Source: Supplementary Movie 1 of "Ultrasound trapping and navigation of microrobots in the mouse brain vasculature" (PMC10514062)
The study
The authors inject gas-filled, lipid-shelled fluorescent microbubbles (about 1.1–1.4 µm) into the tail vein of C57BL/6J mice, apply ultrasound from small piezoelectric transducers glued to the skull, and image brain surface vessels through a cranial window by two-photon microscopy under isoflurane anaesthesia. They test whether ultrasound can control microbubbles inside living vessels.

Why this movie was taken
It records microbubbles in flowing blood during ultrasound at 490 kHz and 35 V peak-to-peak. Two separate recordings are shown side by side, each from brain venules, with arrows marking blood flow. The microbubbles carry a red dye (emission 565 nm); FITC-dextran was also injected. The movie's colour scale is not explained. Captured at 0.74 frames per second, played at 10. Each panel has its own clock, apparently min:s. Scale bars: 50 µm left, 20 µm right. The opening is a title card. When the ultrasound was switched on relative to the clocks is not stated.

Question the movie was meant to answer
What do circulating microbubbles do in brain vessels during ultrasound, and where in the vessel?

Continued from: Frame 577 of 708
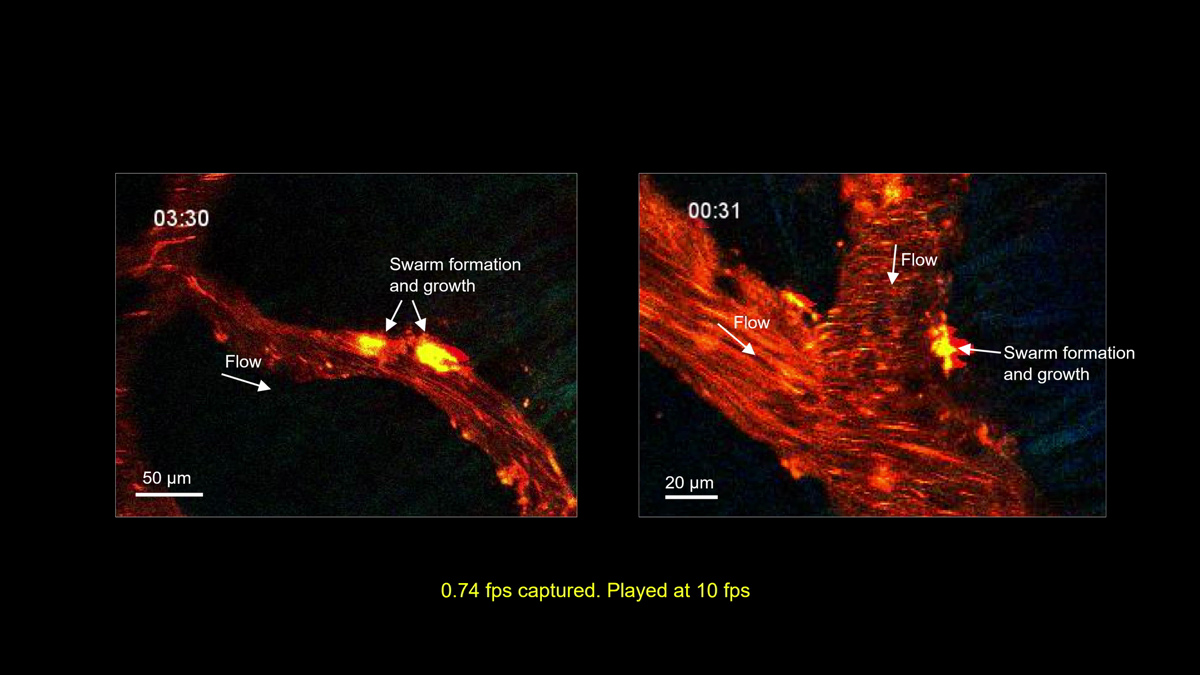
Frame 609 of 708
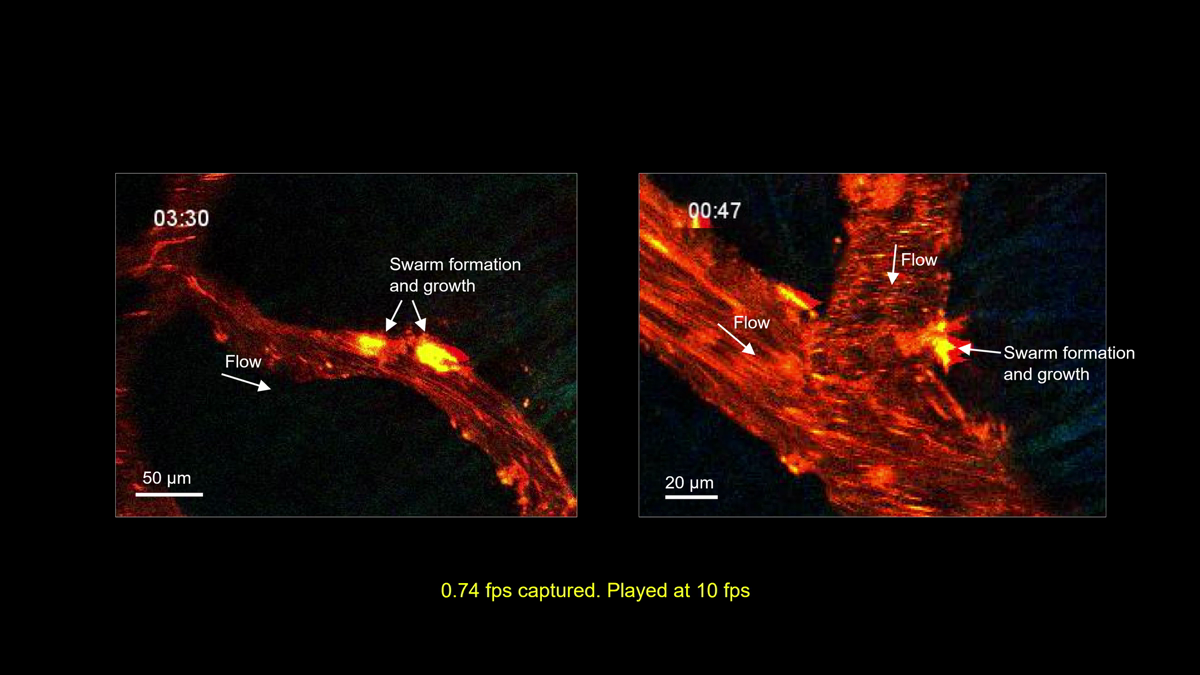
The confluence cluster has now withstood drag for about 31 s and is growing toward the lumen. Its densest part stays on the outer endothelium without clear enlargement, but its total area nearly doubles between 0:31 and 0:47, to about 200 µm². The upstream shoulder begins to reach into the stream at about 0:36, the fainter extension is clear by 0:44, and at 0:47 it is broader, projecting roughly 12 µm. Attraction between pulsating bubbles could build such a loose outer layer, as could an arriving leukocyte or part of the cluster lying out of focus. An earlier tail at 0:33 was gone by 0:35, so this extension may also be lost.

Two streaks run along the wall just downstream at 0:47, unlike the short dashes in the faster stream. They are probably slow-moving particles in the cluster's lee, or bubbles shed from it.

The tissue-tip body keeps the signal it has gained, perhaps bubbles held against an existing adherent cell where the meeting streams are probably slow. Strong streaks in the wide tributary still pass on.

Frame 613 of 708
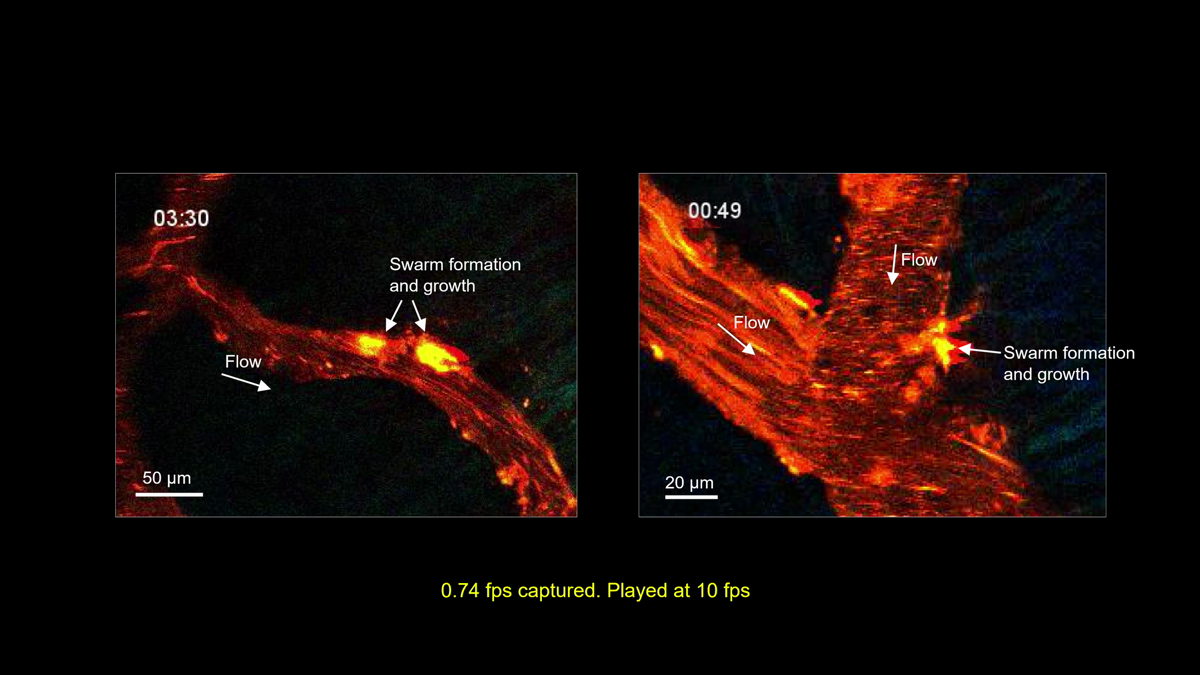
The confluence cluster keeps its grip on the endothelium, now about 33 s after it appeared, but the wall beside it may be starting to leak. A strand reaching about 12 µm into the tissue is more distinct, and tissue within about 10 µm of the wall just upstream brightens in a single view, while tissue between the tributaries does not. Bubbles or dye-bearing plasma escaping through the endothelium would fit; a small side branch or detector fringe could also draw the strand, and one view cannot decide.

The cluster's looser lumen side may be exchanging material with the blood. The dense core is unchanged, while the fainter extension survives one more view, slightly narrower, so it is less fleeting than the tail lost earlier.

Two rounded bodies, each about 5–6 µm across, now lie downstream and lumenward of the core, the farther about 17 µm away. They are not drawn out into dashes like particles in the fast stream, so they are probably moving slowly in the cluster's wake. Drag may have peeled off bubble groups, though arriving groups or leukocytes are possible and no detachment is seen. The two streaks just downstream have gone, as expected of passing particles. The tissue-tip body stays put while streaks in the wide tributary change.

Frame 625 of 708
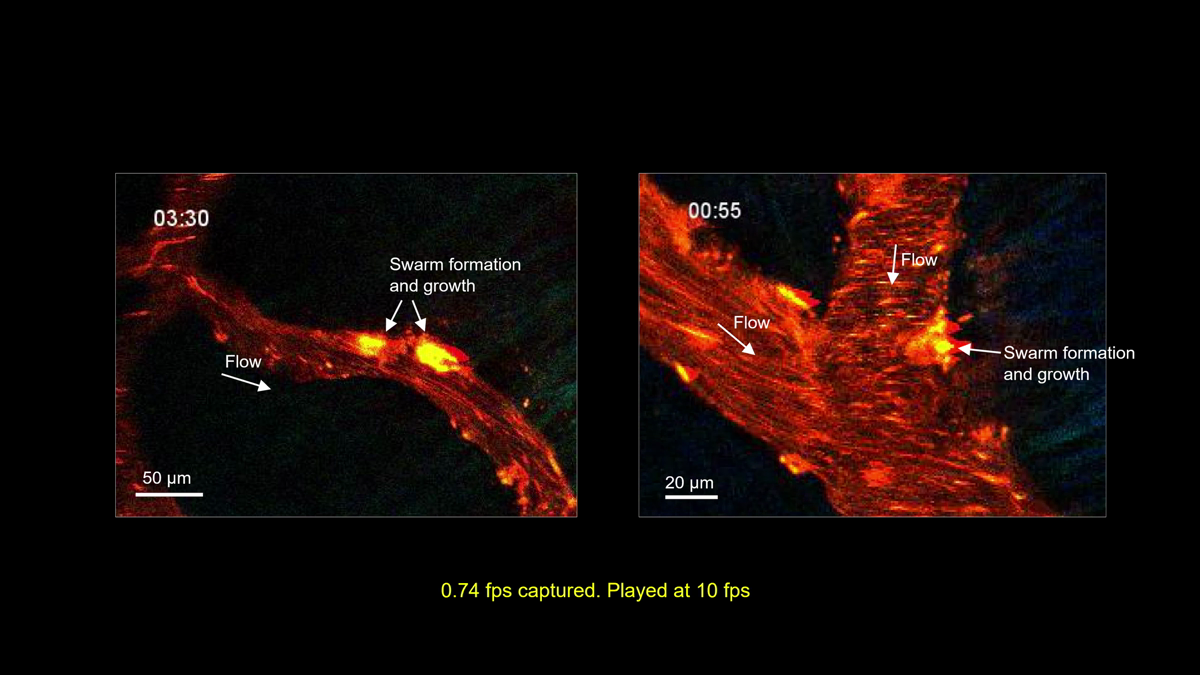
The wall beside the confluence cluster has probably leaked. From 0:49 to 0:55 a mottled cloud spreads into the tissue along the outer side of the narrower tributary, first within about 18 µm of the wall and then to about 25 µm. Tissue between the tributaries and the fibre-like background stay unchanged, so a depth shift fits poorly. The strand leaves a short fragment at the cluster's tissue side, which may mark the escape path or a small branch. Dye-bearing plasma, bubble fragments or whole bubbles could have crossed the endothelium. In chick membrane vessels, strongly driven microbubbles can leave through the wall (PMC10945333); the pressure here is unknown.

The cluster has kept its hold for about 39 s. Through 0:54 its lumen side stays a modest, ragged extension. By 0:55 this is a rounded lobe about 12 µm across beside a brighter core. Because it fills in within one step, a bubble group may have arrived and been held by mutual attraction. A leukocyte settling there could look similar, and only one view shows it.

The two rounded bodies downstream are gone by 0:51, so the wake did not retain them. A strong spot on the far wall of the wide tributary at 0:55 is also new and untested for retention.

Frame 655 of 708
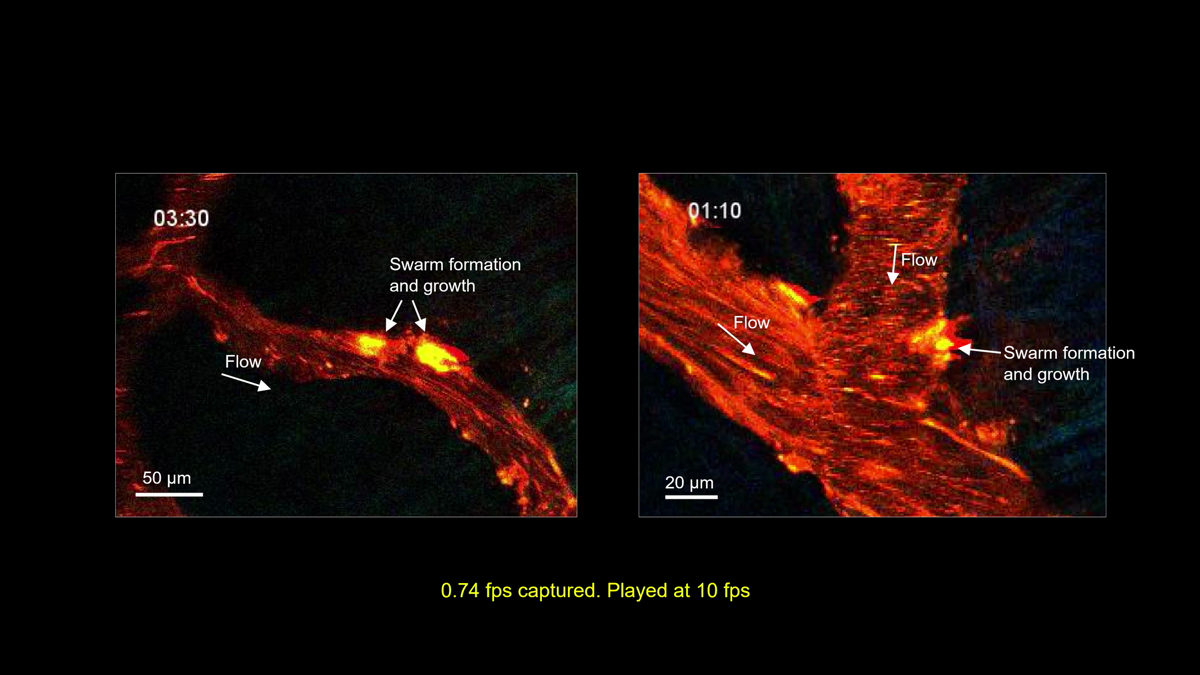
The leaked material beside the confluence is now dispersing through the tissue. Between 0:55 and 1:10 the mottling within about 18 µm of the narrower tributary weakens, while tissue 27–39 µm away gains later and less, and a diffuse glow also builds beside the cluster's downstream side, strongest at about 1:00. This delayed outward spread fits diffusion or drift after a brief escape through the endothelium, not recovery from a focus shift.

The cluster still withstands drag about 54 s after it appeared, and its loose outer layer is probably packing into a firmer one. Its lumen side keeps roughly the same reach through 1:10, but the diffuse, rounded lobe of 0:55 gives way to a stronger, narrower arm. Mutual attraction could draw bubbles inward as shear strips away the exposed ones, so this is reorganisation more than clear growth. Adherent leukocytes remain possible.

At 1:07 and 1:10 long trails curve downstream along the outer wall of the merged vessel. Bubbles shed from the cluster could draw them, as could bubbles passing in the slow wall layer; no detachment is seen. The far-wall spot of 0:55 is not retained. The tissue-tip body stays put.

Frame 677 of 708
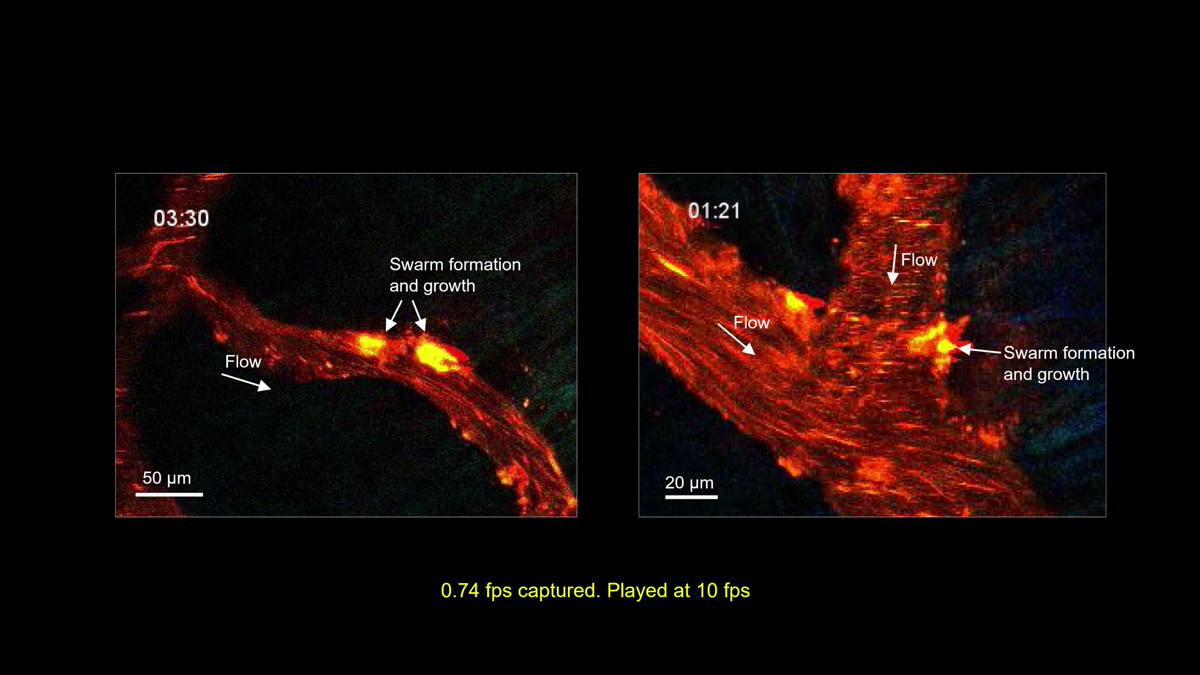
The confluence cluster has now resisted drag for about a minute, but capture is no longer producing clear growth. Its core stays on the endothelium, and the lumen-side arm persists through 1:21 with about the same reach and a tighter outline. Mutual attraction may hold this arm against shear, though adherent cells could also last this long.

Wall contact alone does not ensure retention. Strong bodies appear along the tissue-side wall of the wide tributary at 1:12, on the inner wall of the narrower tributary at 1:15 and on the far wall of the merged vessel at 1:19, and each is gone by the next view. They are probably bubble groups that drag carried away. A hooked trail downstream of the cluster at 1:12 is equally brief and shows no detachment.

The tissue-tip body, elongated until 1:19, is rounder at 1:21, with material reaching downstream. Retained bubbles may be rearranging there, or a cell changing shape. Fewer strong streaks after 1:15 may mean a thinner bubble supply.

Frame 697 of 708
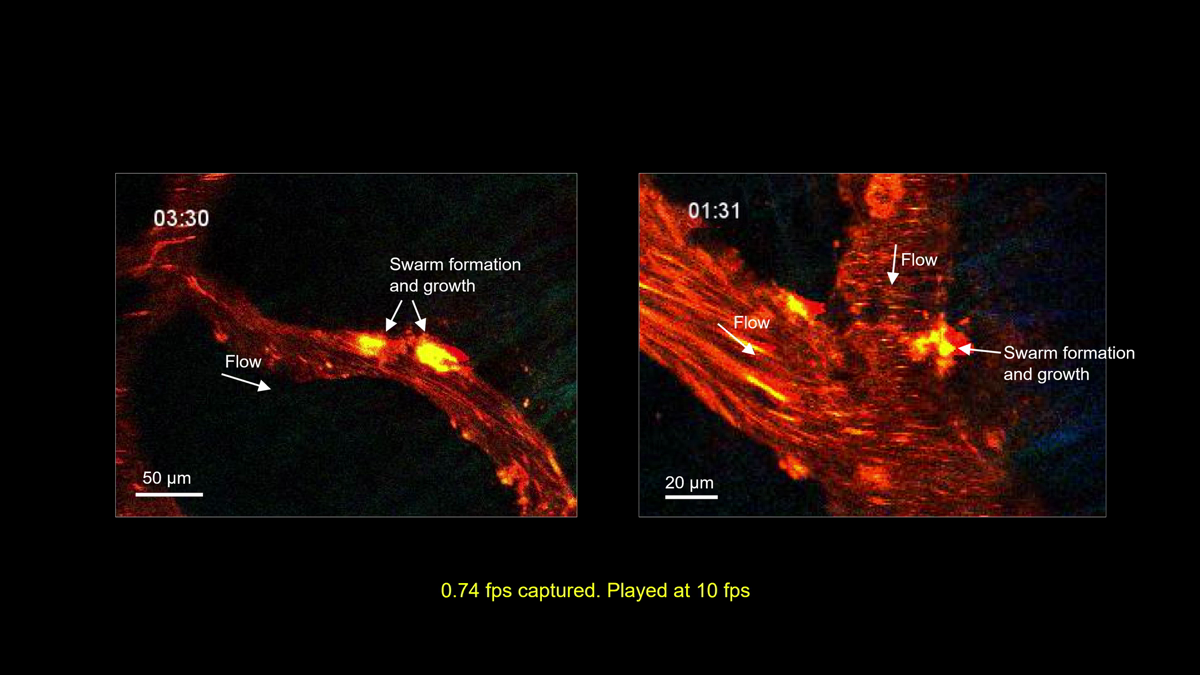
The confluence cluster has held the endothelium for about 75 s, and its lumen-side arm is probably being packed more tightly. From 1:21 to 1:31 the arm's reach barely changes, but its diffuse end becomes a strong lobe that joins the core broadly. Attraction between pulsating bubbles could draw material inward, or incoming bubbles could fill gaps; a slight focus shift remains possible because the tributary wall beside it also dims.

Strong streaks return to the wide tributary at 1:26 and 1:31, which weakens my suggestion of a thinner bubble supply. A long trail curves close past the tissue-tip body at 1:23 and is gone by 1:25, so nearness alone did not secure capture. That body is compact again; the material reaching downstream at 1:21 was not retained.

Upstream in the narrower tributary, a persistent diffuse patch shows a ring-like outline about 13 µm across at 1:31. It may be a leukocyte, a reminder that cells can contribute lasting signal here.

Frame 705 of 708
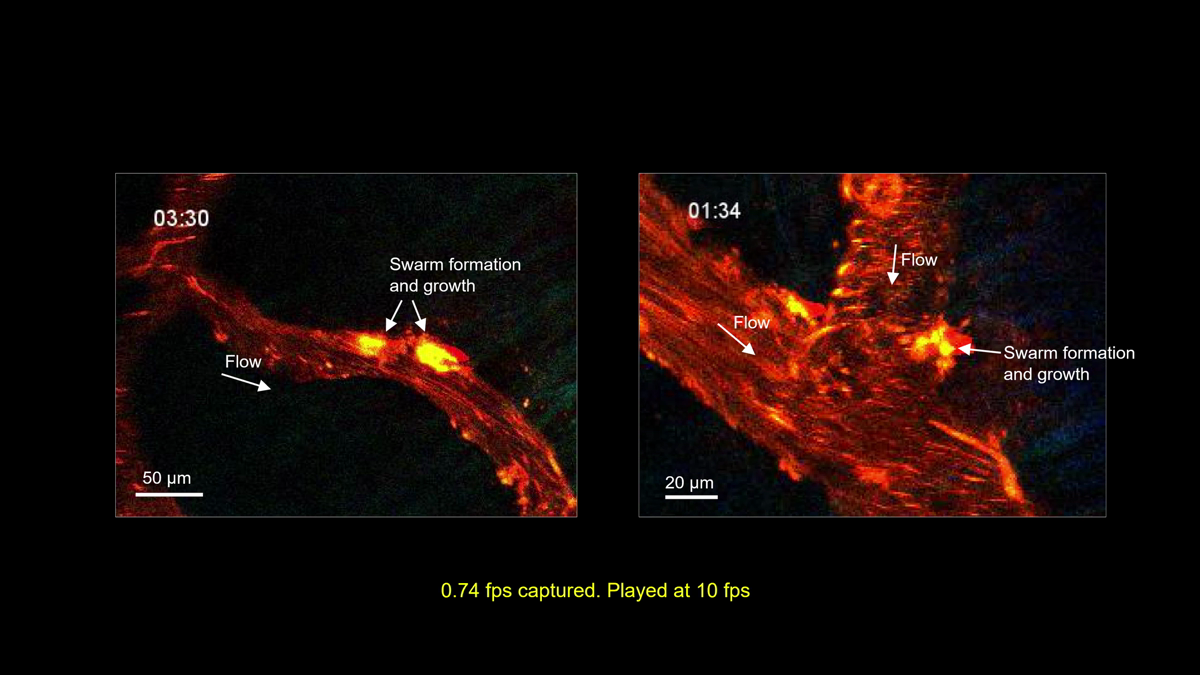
The confluence cluster still holds the endothelium about 78 s after it appeared, with core and lumen-side arm almost unchanged, so capture and loss are probably close to balance. The blood around it remains in motion. At 1:34 a trail roughly 45 µm long follows the outer wall of the merged vessel, resembling those at 1:07 and 1:10. It again suggests bubbles travelling in the slow wall layer, though no detachment from the cluster is seen.

A row of strong spots also lines the tissue-side wall of the narrower tributary, and a curved trail bends around the tissue tip where the streams meet. These are probably bubble groups steered by slow, curving flow; one view cannot show capture. The tissue-tip body stays put. The ring-like outline upstream persists through three views, strengthening the case for an adherent cell.

Because neither recording identifies when ultrasound starts or stops, acoustic holding cannot be separated from adhesion here.

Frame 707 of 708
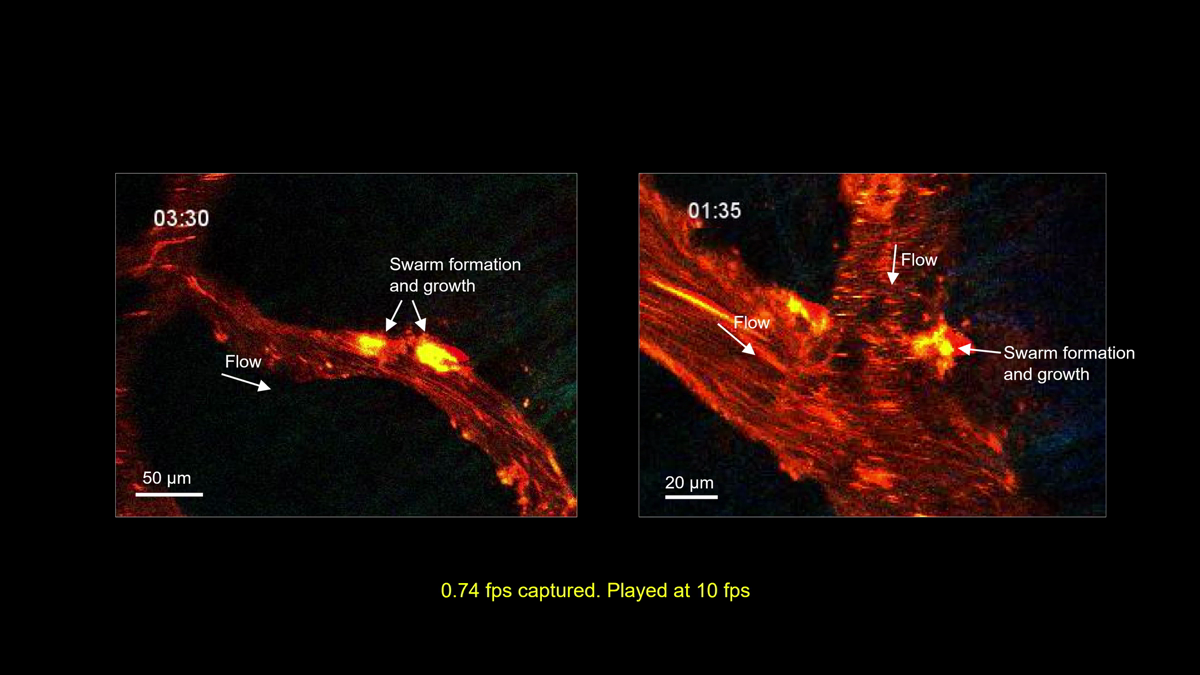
The confluence cluster is still held on the endothelium at 1:35, about 79 s after it appeared, while bubbles around it keep moving with the blood. Its core and lumen-side arm barely change in this step. The row of spots along the narrower tributary's tissue-side wall, the trail around the tissue tip and the long wall trail downstream have all gone, so these were probably passing bubble groups. A new, strong streak in the wide tributary shows that supply continues.

The tissue-tip body gains signal at its downstream end, too briefly to call capture. The upstream patch persists but its ring is less distinct, so its identity as an adherent cell remains uncertain. Tissue outside the cluster's wall is still brighter than before the leak at 0:49.

Together, the recordings support lasting retention at a few wall sites, clear growth at two of them, most bubbles carried past, and probable leakage beside a cluster in each field. Attraction and radiation force could explain the gathering, but without a marked ultrasound onset or offset, adhesion remains possible.

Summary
Brain venules carry microbubbles with the blood, fastest along the axis and slowest beside the endothelium. In a sound field, pulsating bubbles can be pushed across the stream and attract one another while drag pulls them downstream. In the single venule, a mass about 25 µm long was already on the outer wall of the bend at 0:00 and held until the recording stopped at 3:30, gaining mostly in the first 40 s. About 50 µm upstream, a patch faintly present from the start strengthened, condensed into a second compact cluster between 1:22 and 2:08, and kept growing slowly. At the confluence, a thin strand appeared on the outer wall of the narrower tributary at 0:16, thickened view by view, acquired a lumen-side arm, reached about 200 µm² by 0:47 and was still held at 1:35. Material was also retained at the tissue tip. Beside a cluster in each field, signal then escaped into the tissue, from about 0:39 and 0:49 respectively, spread outward with delay and faded: probable leakage through the venule wall. Blood kept streaming past, and most bubbles were carried away.

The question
The movie answers this partly. Most circulating bubbles kept travelling with the blood, but some probably gathered into clusters retained on the endothelium: at two outer-wall sites in the single venule and one at the confluence. Frame 331 shows the condensed second cluster; frames 547 to 609 show the confluence cluster appearing and growing; frame 707 shows its retention; frames 171 and 625 show signal outside the vessels. No single bubble was seen crossing the stream or joining, so navigation to the wall is inferred. Without a marked ultrasound onset, offset or no-ultrasound control, acoustic holding cannot be separated from adhesion, arriving aggregates or labelled cells here. In the paper's Supplementary Movie 2, at the same frequency and higher voltage, a wall cluster shifts against the flow, which passive adhesion would not explain.

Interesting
1. Retention favoured a bend's outer wall and places beside a confluence, while wall contact elsewhere was brief. Local flow or endothelial properties may select capture sites, rather than sound alone. Confidence is low to moderate, with only two fields. Test by mapping wall shear with line scans, then changing transducer direction in the same vessel.

2. Clusters did not visibly stop flow, but the tissue beside them brightened abruptly, and the signal reached farther tissue later. Held, pulsating bubbles may open the endothelial barrier where they sit. Confidence is moderate to high for leakage and low for its cause or cargo. Test with separate dextran and bubble-dye channels, depth stacks, and clusters held with and without ultrasound.

3. Knobs and ring-like bodies stayed on venule walls, and the one at the tissue tip gained signal. Adherent leukocytes could bind or engulf bubbles, helping to seed clusters; in other work, leukocytes adhered to vessels made leaky by ultrasound and microbubbles (PMC7778596). Confidence is low because cell identity is unknown. Test by labelling leukocytes (Ly6G or CD45) in a separate channel and repeating after neutrophil depletion or without ultrasound.

